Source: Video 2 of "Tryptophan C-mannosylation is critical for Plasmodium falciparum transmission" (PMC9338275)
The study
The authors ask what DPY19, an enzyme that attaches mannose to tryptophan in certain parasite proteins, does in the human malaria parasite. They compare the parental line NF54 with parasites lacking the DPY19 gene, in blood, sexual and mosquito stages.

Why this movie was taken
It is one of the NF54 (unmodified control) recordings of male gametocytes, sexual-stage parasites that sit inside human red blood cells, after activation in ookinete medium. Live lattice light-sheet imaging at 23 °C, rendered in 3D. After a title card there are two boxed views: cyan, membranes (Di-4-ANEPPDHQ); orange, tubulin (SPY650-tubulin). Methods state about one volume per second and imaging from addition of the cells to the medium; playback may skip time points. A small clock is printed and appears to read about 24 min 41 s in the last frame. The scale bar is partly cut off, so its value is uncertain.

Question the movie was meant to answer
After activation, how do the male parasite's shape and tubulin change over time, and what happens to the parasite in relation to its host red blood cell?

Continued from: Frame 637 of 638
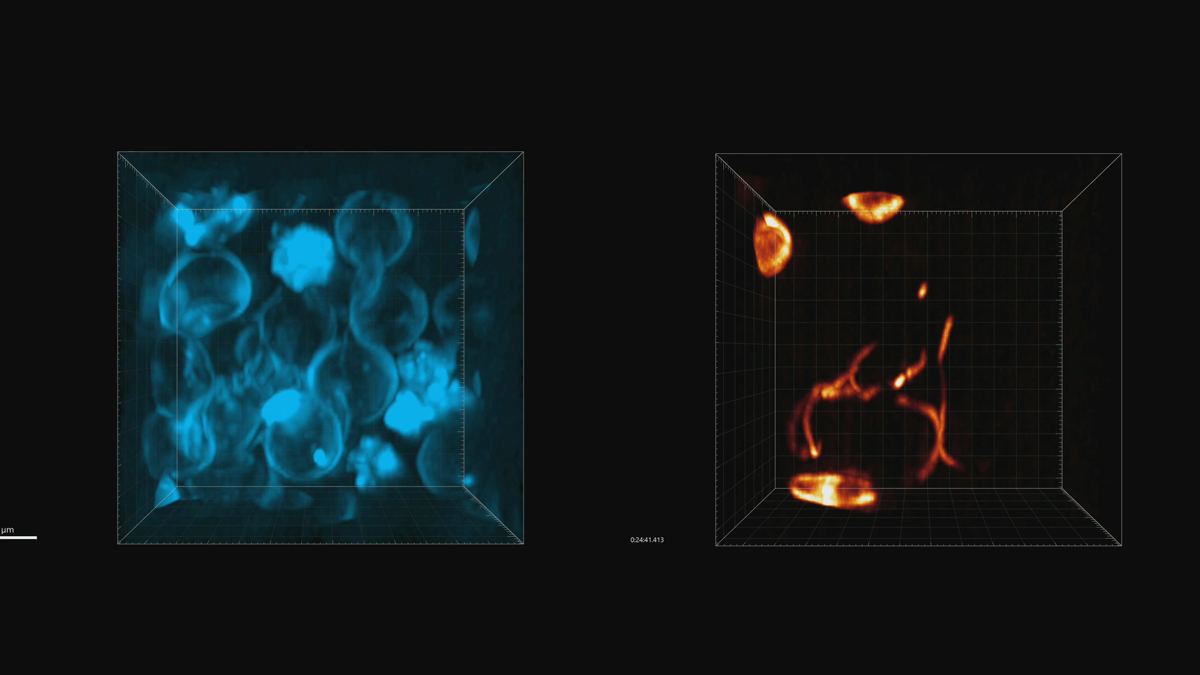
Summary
A male gametocyte builds axonemes inside its red cell, slips partly out of it, then sets the axonemes beating and probably sheds some as gametes. The male drifts in at about 2:06 to 2:18, already round, with almost no tubulin. Its tubulin rises more than tenfold from 3:00 to 9:18, forming a ring by 5:24 and parallel strands by 7:42, as expected for axonemes assembling and coiling around the nucleus. Neighbouring gametocytes show no such rise, so dye uptake alone is unlikely.

Its host rim is complete until 6:54 and broken from about 7:12, with the parasite protruding beside a membrane cup. The coil loosens from 9:12, and by 9:48 slender flagella radiate from a knot beside the membrane clump. Dynein-driven bending best explains their rapid reversals through 10:18. From 10:41 strands lie draped along red cells, and from about 14:05 they barely move. A separate filament, probably a free gamete, keeps moving from 12:35 until soon after 19:23; another strand leaves the volume by 13:53. At 24:41 the axonemes are nearly static but still tubulin-positive. The second half replays these events with the signals separated, then continues from 17:11 to 24:41.

Several brighter gametocytes carry tubulin over their whole cortex and never exflagellate. They look like the parasites the authors label macrogametocytes in companion recordings, so they are probably females or non-responders. One goes from oval to nearly circular between 4:36 and 5:24.

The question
The movie answers most of it. Tubulin goes from barely detectable to a coil of strands (frame 203, 7:42), opens into flagella (frames 267–283, 9:24–10:18) and stalls (frame 637, 24:41). The male's own rounding was missed, because it arrived round; the rounding in frames 101–119 belongs to a bright, probably female gametocyte. Relative to its host, the male lies inside an intact rim (6:54), then protrudes past a broken one (frames 141–261, 7:18–9:12), about two minutes before exflagellation. That supports the authors' partial egress, though the pore is not resolved and crowding hides what happens to the host membrane later. In a companion NF54 recording a male egressed fully within about a minute, so the extent of egress varies within the control line. NF54 alone cannot reveal what DPY19 does.

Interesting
The bright membrane clump sits inside the host cell before egress, at the edge of the cup during it, and with the residual body afterwards. In *P. berghei*, vesicles of ruptured vacuole membrane gather inside the red cell and the pore forms toward them in males (PMC5824807), so the clump is probably such material; a companion NF54 male had similar clumps where it left its host. Labelling host glycophorin and a vacuole-membrane protein would test this.

Axonemes stall along red-cell surfaces while one filament keeps bending. Adhesion may hold gametes before their motors fail; I am moderately confident, since light damage or ATP loss could also stop them. Comparing beating with sparse or enzyme-treated red cells, and at lower light dose, would test this.

In these recordings weak tubulin soon after activation, rather than strong tubulin, marks the male. Males may dismantle cortical microtubules sooner, freeing tubulin for axonemes. Confidence is low, because few males were followed. Imaging sex-reporter parasites with tubulin and DNA dyes from before activation would test it.

